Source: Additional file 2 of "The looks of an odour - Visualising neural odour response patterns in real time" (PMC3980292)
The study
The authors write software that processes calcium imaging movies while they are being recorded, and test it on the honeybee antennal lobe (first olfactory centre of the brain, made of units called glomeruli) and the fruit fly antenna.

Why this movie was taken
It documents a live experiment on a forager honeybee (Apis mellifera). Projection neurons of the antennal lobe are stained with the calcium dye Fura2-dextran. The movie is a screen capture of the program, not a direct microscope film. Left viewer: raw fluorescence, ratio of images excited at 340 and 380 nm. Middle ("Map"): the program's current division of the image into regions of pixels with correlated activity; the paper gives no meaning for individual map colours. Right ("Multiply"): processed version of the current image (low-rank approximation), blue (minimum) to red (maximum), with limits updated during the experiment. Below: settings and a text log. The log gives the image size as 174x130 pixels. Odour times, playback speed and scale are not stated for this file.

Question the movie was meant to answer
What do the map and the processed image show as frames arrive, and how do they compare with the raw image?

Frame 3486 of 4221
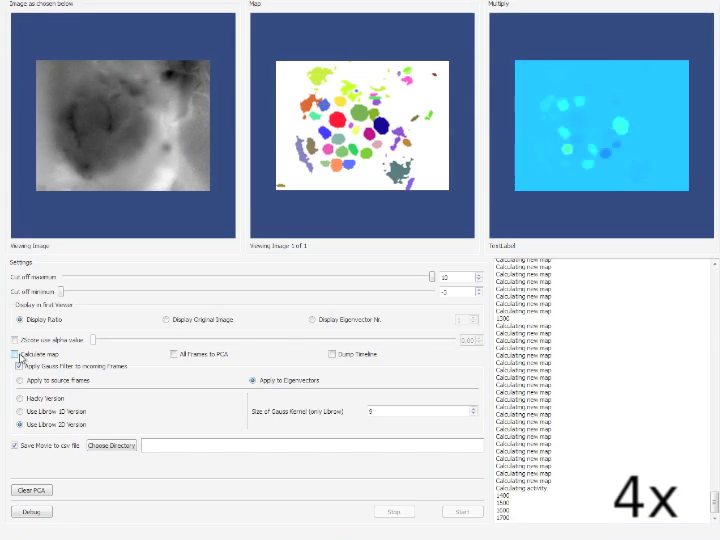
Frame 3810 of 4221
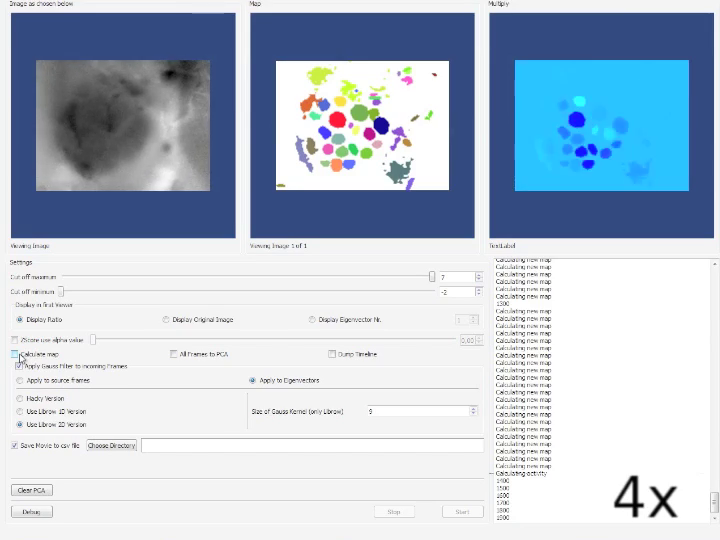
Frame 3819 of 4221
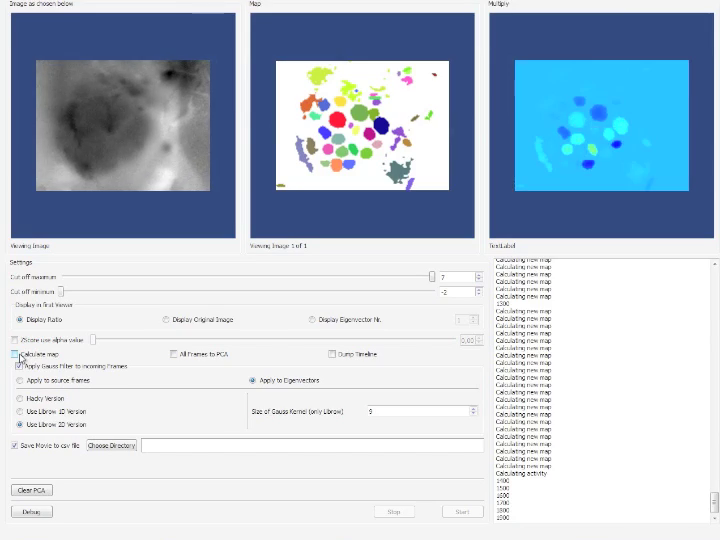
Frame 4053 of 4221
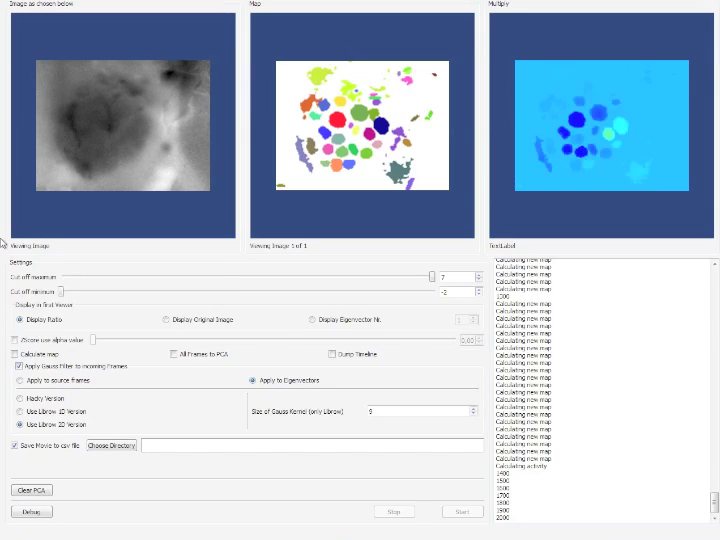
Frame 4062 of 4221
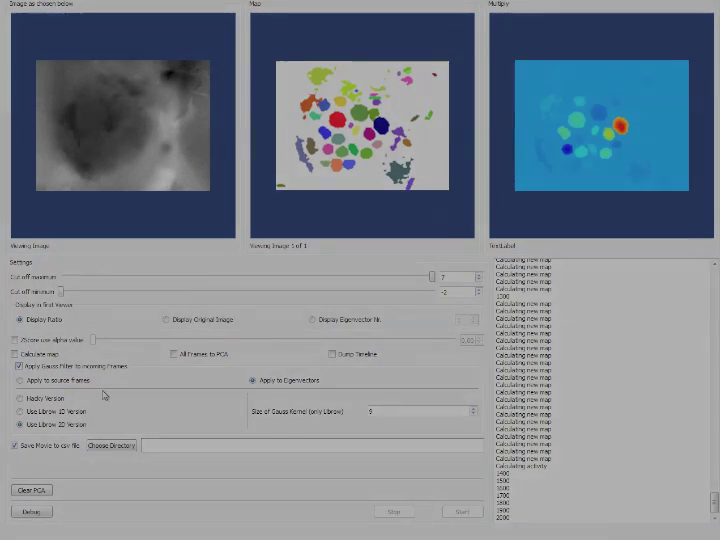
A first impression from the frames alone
The edge unit's repeated high states come with different partner units each time. Seen: at 3406 the inner neighbour is higher than the edge unit and several upper units are high; at 3516 the left and lower-left units are raised; at 3627 patches outside the lobe rise too; at 3849 the inner neighbour is near the bottom while a lower-left unit is high; at 4062 the inner neighbour and many other units are high. Established: one odour at a constant dose tends to evoke a broadly repeatable glomerular pattern, though adaptation and timing can alter it. Inference: these high states are unlikely to be repeats of one odour sampled at the same phase. They fit independent spontaneous bursts or different stimuli better, which gives some evidence on the odour question even without stimulus times.

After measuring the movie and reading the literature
Spontaneous flicker of bee glomeruli, as published
When one spot in a bee's smell centre lights up, most of the other spots lit with it differ from time to time, and the paper's own figure of what appears to be the same brain view shows such flicker as activity without any odour.

The question is whether an edge glomerulus of the bee antennal lobe, each time it brightens, does so in different company, and whether that tells us if an odour was present. Two decisive tests cannot be run: there is no stimulus log for this file, and only a screen capture, one frame in eight, is available. All counts are from one bee.

The brightening is mostly real. Processed values follow each unit's own raw fluorescence and not that of others, and the image barely moved. But 3 of 12 processed peaks, including those at 3641 and 3785, have no raw support. The reader's frames were partly off: 3406 is not a peak, and 3516 and 3627 are small.

The company does change. Of 66 pairs of peaks, 3 have similar partner patterns and 1 is opposite. The mean similarity, 0.05, is barely above a time-shifted control, and 0.10 for the eight strongest. "Different each time" goes too far: the inner neighbour is above its mean at 12 of 12 processed peaks. That figure drops to 7 of 12 in the raw panel, and scatter between touching units could add to it.

The proposed refuting test was to align peaks by onset. Only two episodes run at real speed. Matched phases correlate at -0.24 and nearby alignments do not help, so these two do not look like one response seen at different moments. Partners also change inside an episode: from 3841 to 3873 the inner neighbour goes up, to the floor, up and down while the edge unit stays high. Similarity is nominally higher within episodes (0.11, 16 pairs) than between (-0.08, 20 pairs), but arbitrary windows give differences as large. Changing company is therefore weak evidence on the odour question, less than the reader claimed.

The paper does more. Figure 7, titled spontaneous background activity and described as observed without odour, fits this field to about one movie pixel over 12 units. One of its seven panels matches frame 3385, just before the reader's range, at r=0.97 against 0.81 for the next best. The other six were not placed, and its raw row is displayed differently from the movie's. Its panels already show the edge unit high with changing partners.

Seen: changing partners, mostly real signals, no excess synchrony (p=0.13). Inferred: that no odour was given through 4071. Untested: what couples the units. Resting coupling between glomeruli or projection neurons is already reported in bees. I commit to spontaneous fluctuation with weak, uneven coupling, at about 85%; the source already plots it, and little is new.

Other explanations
1. Different odours, or an odour somewhere in 3406-4071 (about 8%). For: syringe delivery possible, no times given; two episodes with nominally different patterns. Against: Figure 7 presents what appears to be this field, and probably frame 3385, as no-odour data; no excess of synchronous units (p=0.13); partners change within one episode. The synchrony test is not decisive, since an odour can drive few units.

2. Repeats of one odour sampled at different phases (about 2%). Against: matched-phase r=-0.24 and no nearby alignment rescues it, but this rests on 2 episodes.

3. Artefact of noise, low-rank mixing or movement for the whole effect (about 5%). For: raw-to-processed correlation only moderate; 3 of 12 peaks lack raw support; OG has no raw counterpart; at 3625 patches outside the lobe rise on the frame with the largest image shift (0.16 px from median), so small movement is plausible there. Against: matching but not cross-matching raw traces.

4. Fully independent bursts, the reader's wording. Not favoured: E-I correlation ranks 1st of 91 unit pairs in processed and 3rd in raw (0.22, p=0.008). It is uneven, though: raw 0.35, 0.08, 0.19 in three parts of the movie, and scatter between touching units was not excluded.

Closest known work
Nearest: PMC3980292 (source, opened). Same: very probably the same bee and field, spontaneous activity plotted in Figure 7 with changing partner units. What is left over: only a count and a correlation of partner patterns around one unit's peaks.

PMC10299490 (opened, passages): Granger analysis of honeybee antennal-lobe calcium traces finds links between glomeruli without odour, denser and odour-specific with odour. Same: coupling at rest. Differs: other imaging and analysis, no pattern comparison around one unit's peaks.

PMC4516877 (opened, passages): coincident spiking of honeybee projection neurons occurs spontaneously, unevenly between units, and more with odour. Differs: spikes, not glomerular images.

PMC3474990 (opened, keyword passages): odour-pattern distances; nothing on this question in what I read. PMC3824823 (opened): no match for spontaneous or background activity.

Galan et al. 2006 (spontaneous correlated activity between glomeruli): not opened; seen only as reference 35 of PMC10299490.

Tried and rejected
- Plain jet colour table: residuals near 35 from video colour clipping; replaced by a floored table with residuals of 3 to 9.
- Region OG (beside the edge unit) as a partner of E: dropped, since its r=0.51 has no support in its own raw trace.
- Movement as the cause of E's high states: not supported, possible at 3625.
- Phase sampling of one repeated response: not supported in 2 real-speed episodes.
- My earlier wording that partners change "just as much" within as between episodes: narrowed; the difference of 0.19 is not significant but favours within.
- A fixed opponent R17: weakened; absent in the first third.
- Odour-like synchrony: maximum 8 of 13 units, p=0.13.
- Placing the other 6 Figure 7 panels in the movie: 0.68 to 0.81, not claimed.

